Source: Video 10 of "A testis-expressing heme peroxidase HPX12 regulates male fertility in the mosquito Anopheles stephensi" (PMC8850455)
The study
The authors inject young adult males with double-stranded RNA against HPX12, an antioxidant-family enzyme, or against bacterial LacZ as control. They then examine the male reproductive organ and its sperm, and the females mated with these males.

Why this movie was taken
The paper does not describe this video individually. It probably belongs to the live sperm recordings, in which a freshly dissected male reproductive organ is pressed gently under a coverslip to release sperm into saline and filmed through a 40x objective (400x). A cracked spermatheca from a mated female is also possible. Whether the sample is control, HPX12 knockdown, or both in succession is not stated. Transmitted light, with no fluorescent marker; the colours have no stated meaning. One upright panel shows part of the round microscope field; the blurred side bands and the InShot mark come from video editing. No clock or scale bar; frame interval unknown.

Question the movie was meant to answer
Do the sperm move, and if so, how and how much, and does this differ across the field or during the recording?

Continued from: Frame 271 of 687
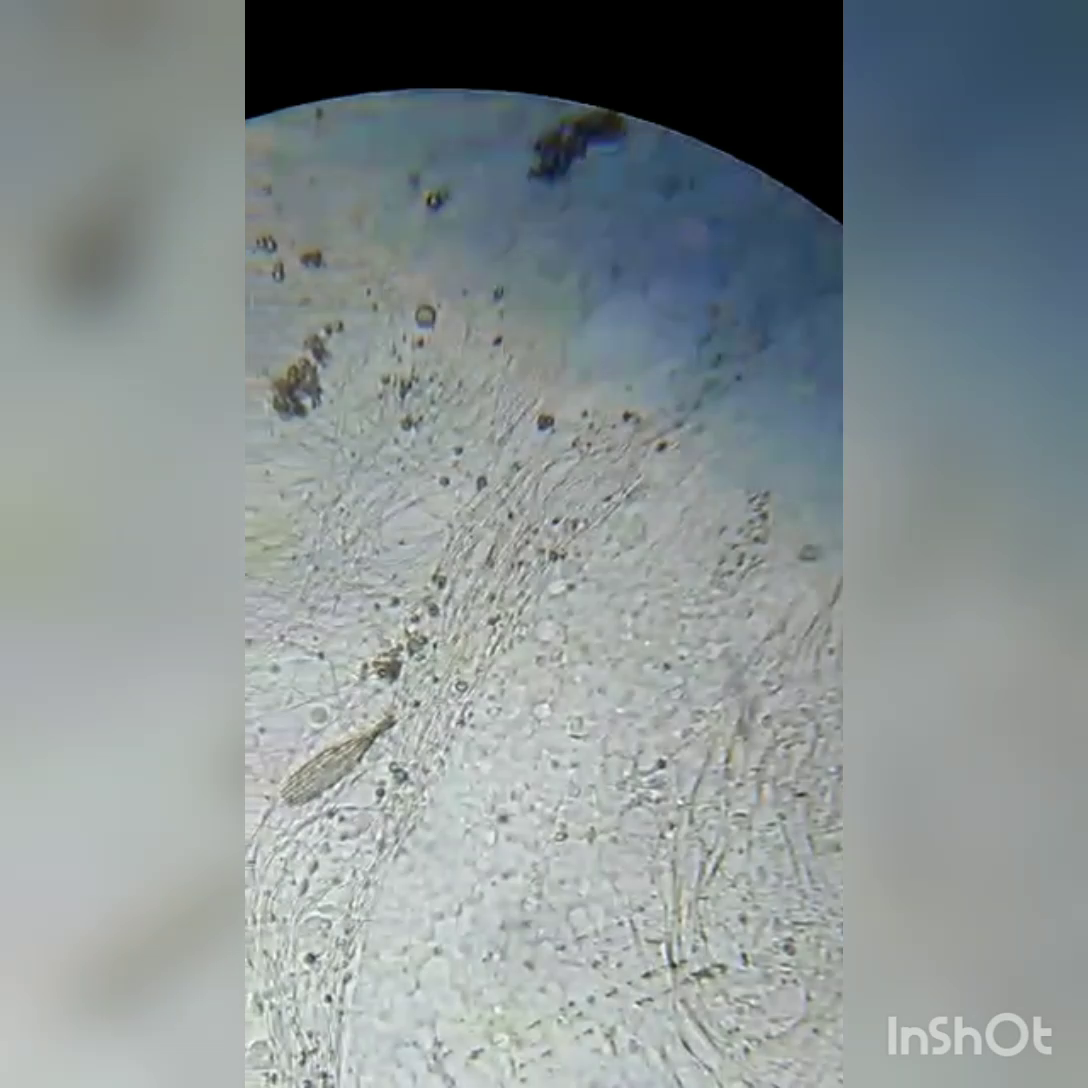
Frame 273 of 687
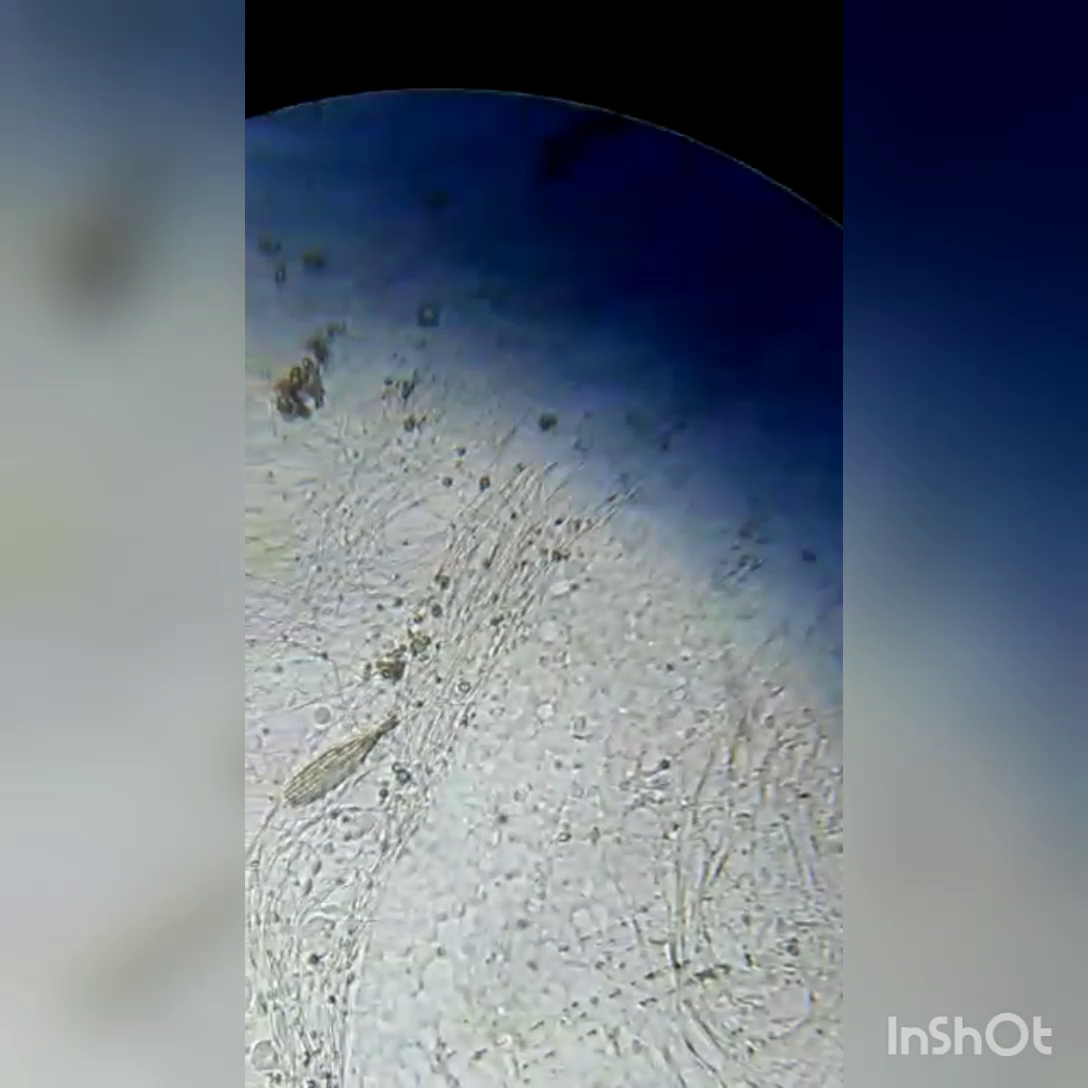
The sperm and surrounding cells do nothing detectable over these two frames. The long tract, the crossing fan of tails, the pale round bodies and the shed scale keep their arrangement and shift together by a hair, so residual stage or camera drift explains the movement. The interval is too short to add to the motility question.

The tract now seems to end sooner and the cells beyond it fade, but the sperm have not retracted or dispersed: the shade deepens abruptly between neighbouring frames, too fast and too broad for a tissue response, and probably reflects uneven illumination or camera exposure. Tails and granules that were faintly visible there a moment ago are simply hidden. The tract's true end therefore cannot be placed, and the few sperm noted earlier in the saline beyond the mass should be treated cautiously wherever that area was similarly shaded.

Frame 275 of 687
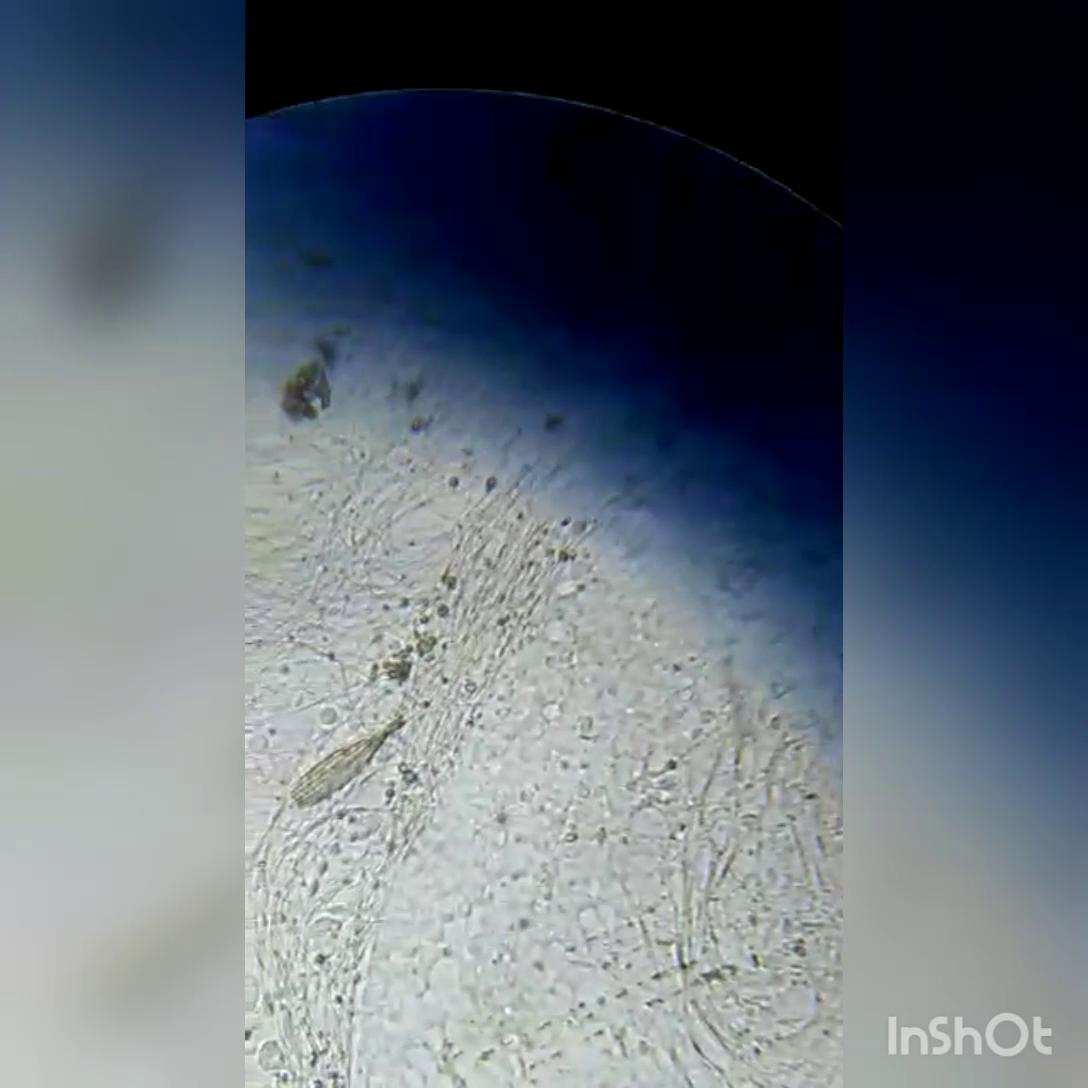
The sperm and the cells around them still do nothing detectable. The long tract, the crossing fan of tails beside it, the pale round bodies and the shed scale all shift together by the same small step, including structures on opposite sides of the tract. This fits residual stage or camera drift, with no tail gliding past its neighbours or visibly changing its bend. Two frames could cover only a fraction of a flagellar beat, so motility stays undecided.

The tract's far end and the cells beyond it fade further, but these tails have not been withdrawn or lost. A shadow spreads inward over them while the rest of the tissue keeps its brightness. That local pattern argues against the overall exposure change I offered earlier and favours uneven light, probably from a misaligned light path or camera. Any sperm activity at that margin is now hidden, so its apparent emptiness says nothing about dispersal.

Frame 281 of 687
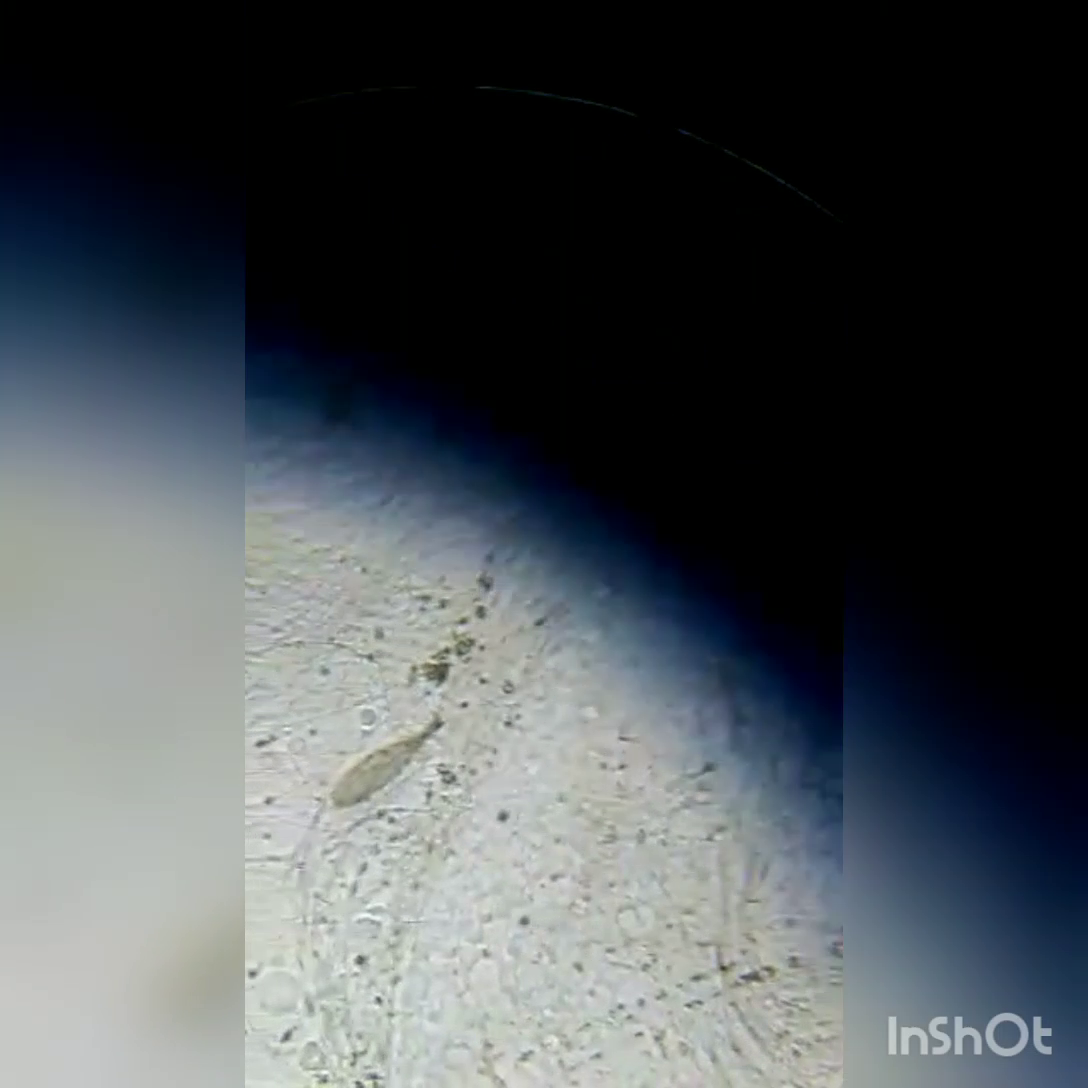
The sperm and neighbouring cells again show no activity of their own. The shed scale, the pigmented clump beside it, the pale round bodies near it and the second group of tails across the cell-rich zone all slide sideways by nearly the same distance. They keep their spacing, so the stage is carrying the preparation rather than flagella propelling sperm. Two small dark specks in the cell-rich zone stay put as the tissue passes, so they are probably dirt in the optics, and not every dark granule here should be counted as a cell.

The long tract seems to dissolve, but its tails have not dispersed: they smear out progressively while neighbouring dark bodies stay visible, and the scale loses its ridges too, pointing to lost image detail. The shadow then jumps inward within a single frame, far too abruptly for a tissue response, hiding the tract's far end. Flagellar beating cannot be judged here, so motility remains undecided.

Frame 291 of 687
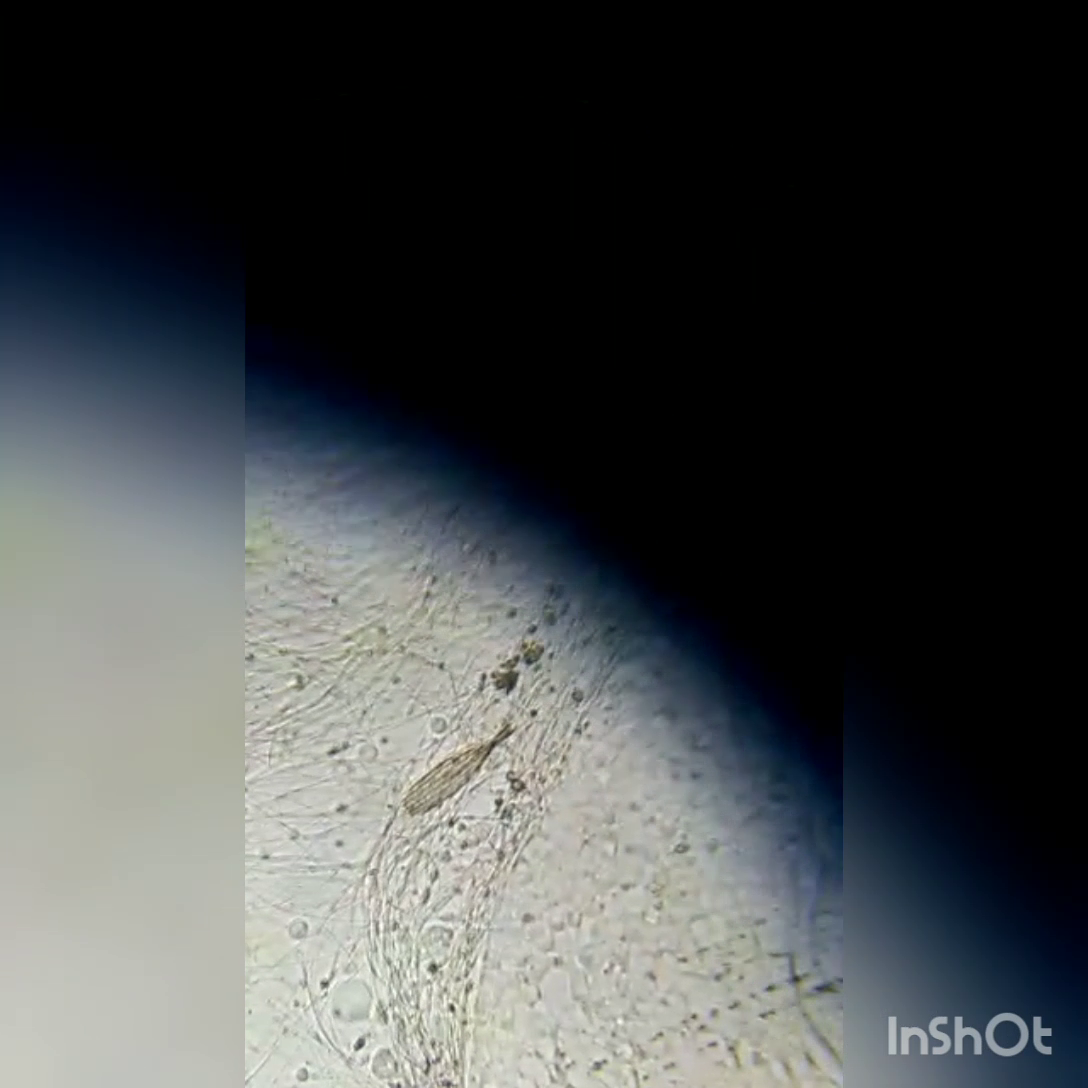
The sperm are still being carried rather than swimming. The scale, the pigmented clump and the tract beside them slide sideways together, then almost stop. As they slow, the tract returns on its former course with individual tails distinct and the scale's ridges restored, confirming that its earlier dissolution was lost image detail rather than dispersal.

In this clearer view, the long tails arch past the scale in loosely separated strands, with pale round bodies and dark granules caught between them; finer tails cross the neighbouring region at many angles. This would fit partly opened sperm bundles mixed with spermatids, residual cytoplasm or secretory vesicles, though pressing could have brought them together.

The shadow first closes in further, hiding more than half of the mass, then starts to draw back while the tissue is almost still, showing tails continuing beyond the pigmented clump, so the tract extends farther than it seemed. Over those last few frames the tails keep their bends, but the sample is too short to rule out beating, and motility remains undecided.

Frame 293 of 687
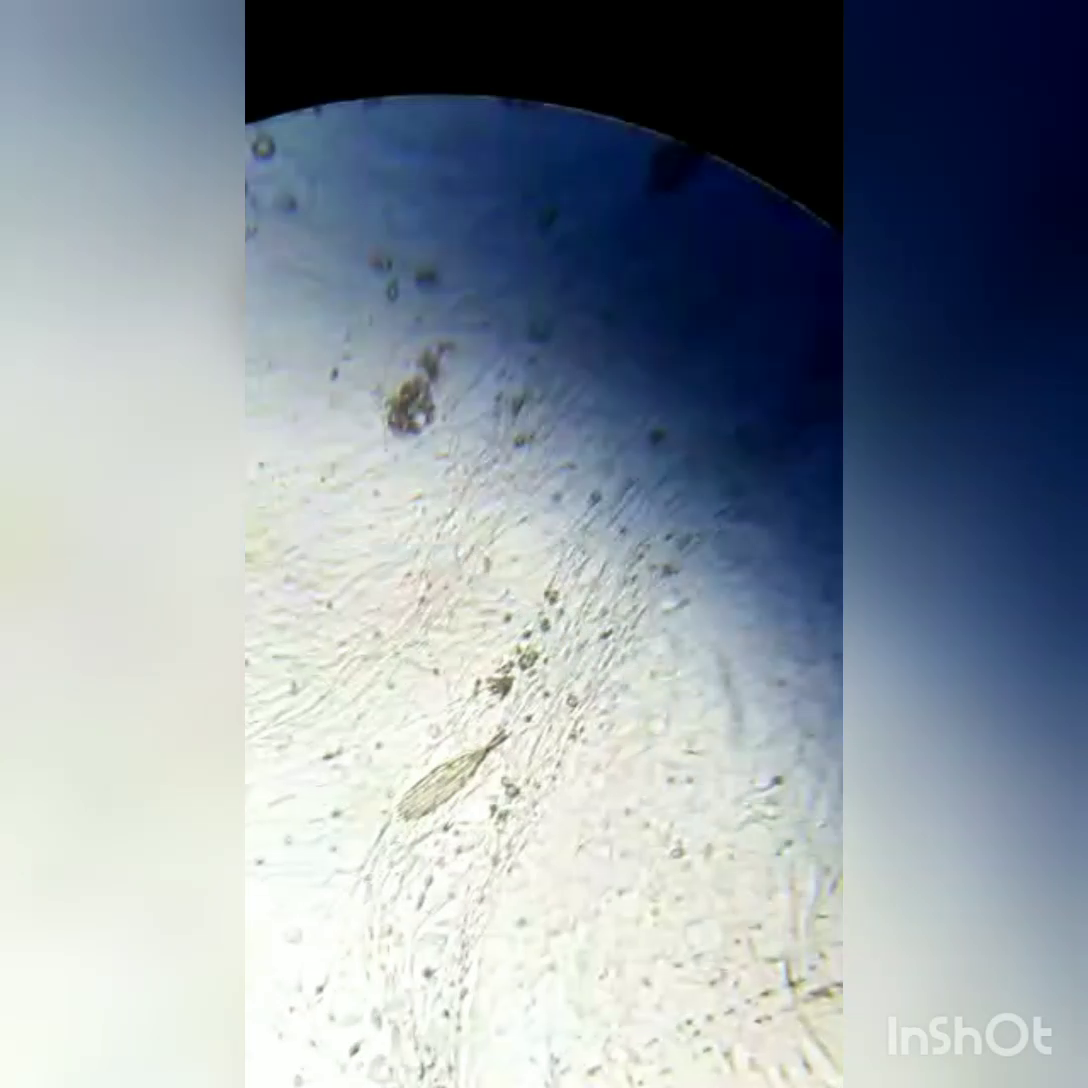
The sperm tissue stays in place while the shadow lifts off it within one frame, so tails and cells that seem to appear were there all along. The scale, the adjacent pigmented clump and the tract barely shift and keep their spacing, which rules out fresh outflow or swimming as the source.

The long tract runs well past the pigmented clump, where its tails stay roughly parallel but spread into looser strands. Beyond them lie a larger, irregular pigmented cluster and scattered round bodies, with few tails resolved. The cluster is probably torn sheath or fat body, and the round bodies may be detached germ cells or secretory droplets. This could be the thinning edge of the spilled mass, though remaining shade and soft focus may hide fine tails.

The pale round bodies beside the near tract fade because the image brightens, not because they burst. Two frames are too few to judge beating.

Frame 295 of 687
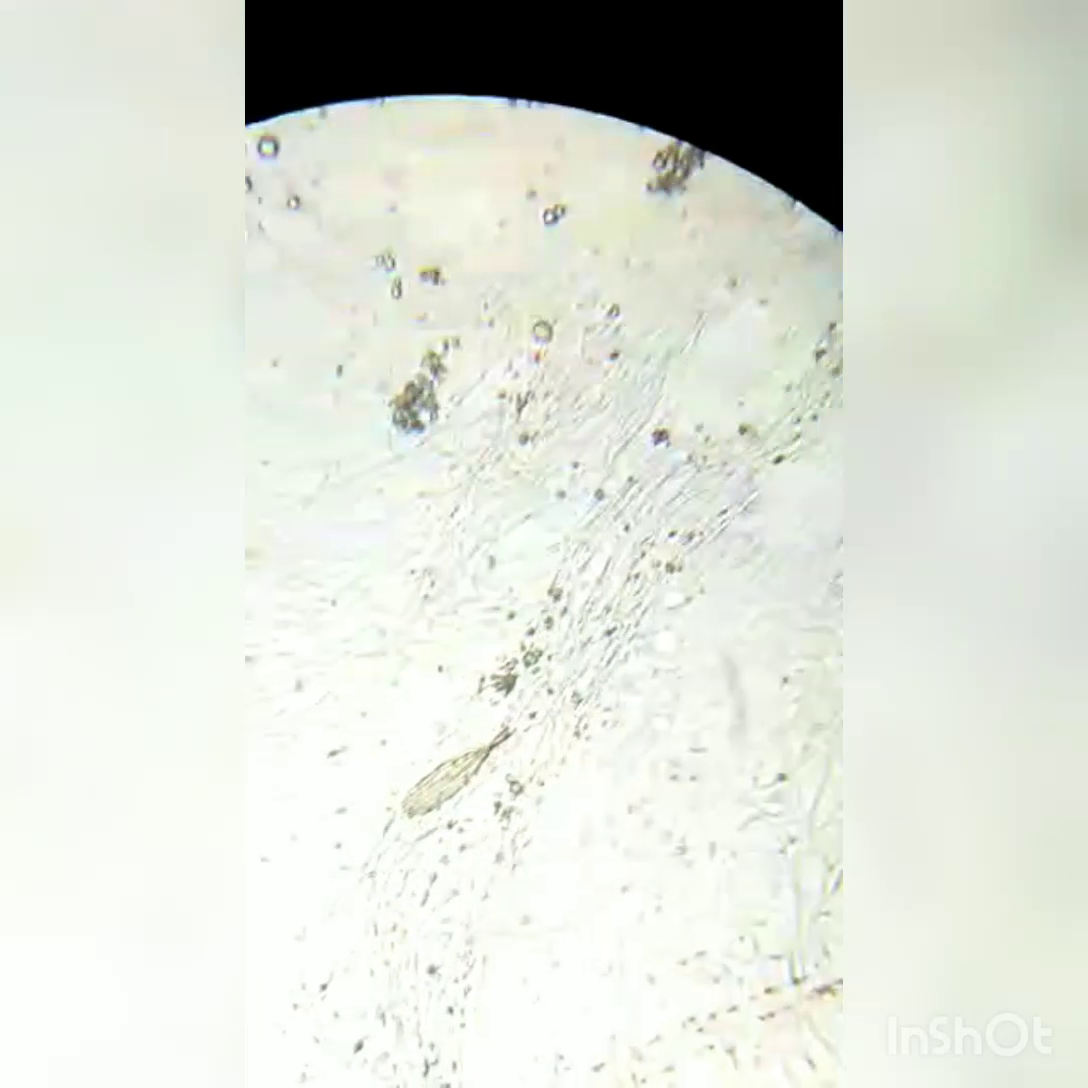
The sperm mass does not move or spread here. The remaining shadow lifts and exposes tails and cells that were already in place, while the scale, the pigmented clumps and the near tract shift together by only a hair.

The long tract does not end at the former shade but divides. Some tails run on as straight, sparse strands, while others veer aside in a looser band studded with dark granules, leaving a nearly clear patch between them. Pressing probably split a sperm bundle, or two bundles lay side by side, though the splitting itself is not seen.

Farther out, the tails give way to scattered round bodies with sharp rims and another granular pigmented cluster. This strengthens the reading of a thinning spill edge in that direction. The sharp rims suit secretory or lipid droplets better than germ cells. Tails that seem lost beside the scale are washed out by the brighter image. Motility remains undecided.

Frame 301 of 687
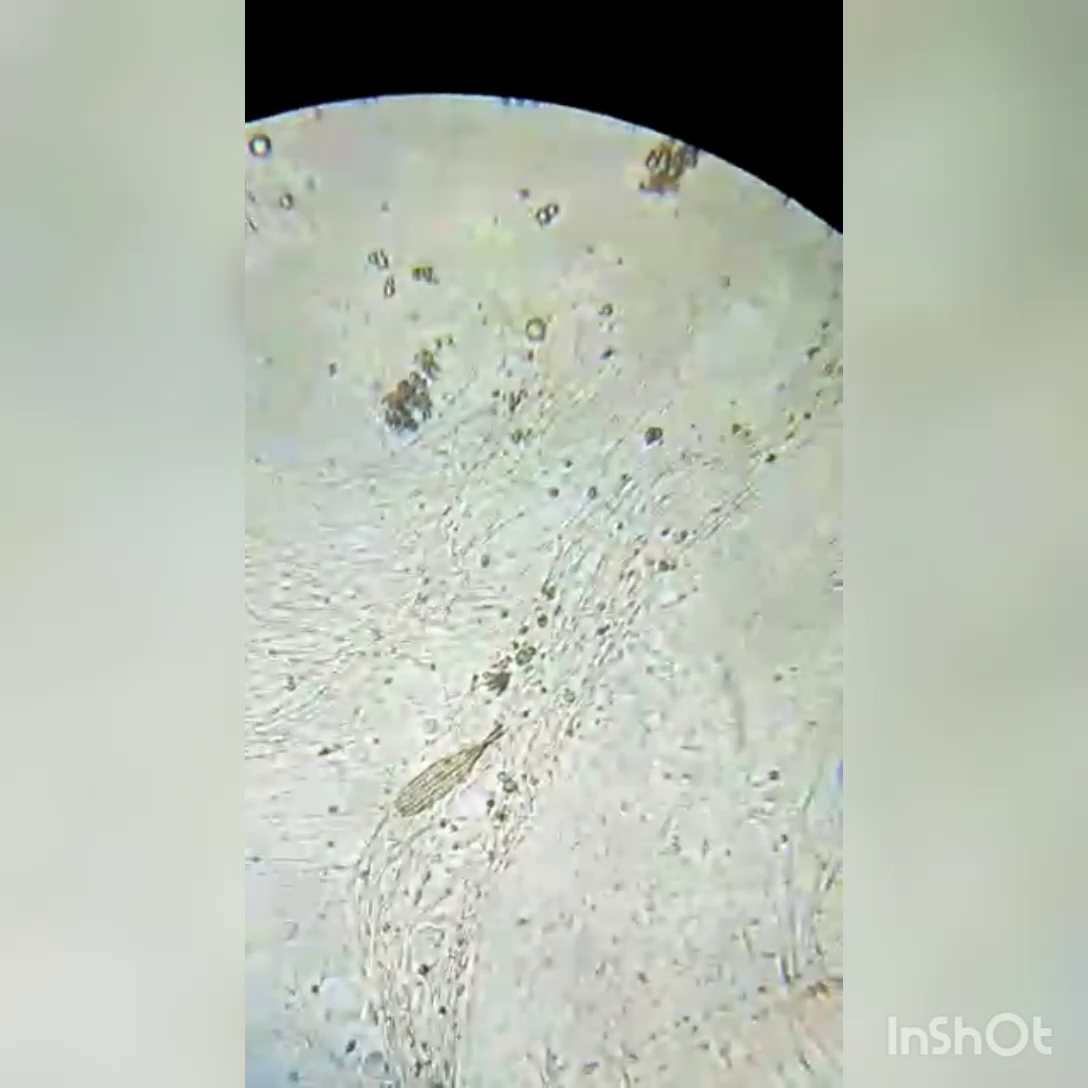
The sperm mass stays in place and shows no resolvable beating. The scale, the pigmented clumps, the sharp-rimmed droplets and the dark granules within the tract all creep sideways by the same small step, and the rim of the microscope field goes the same way, so mostly the camera moved. Those granules are useful passive tracers, because vigorously beating flagella would probably jostle loose neighbours. None visibly leaves its place, which adds weak evidence for low activity, although trapped granules or six frames could hide it.

As the image dims, the washed-out tails return where expected. A broad mat of fine, wavy, nearly parallel tails meets the main tract at a steep angle on the scale's side, while the opposite side holds mostly small granules and short filament segments. Just past the scale, two bands of long tails flank a looser core of round bodies and crossing filaments, perhaps a partly opened bundle or two adjacent ones. The sparse far strands fade through lost detail, not withdrawal. Motility remains undecided.

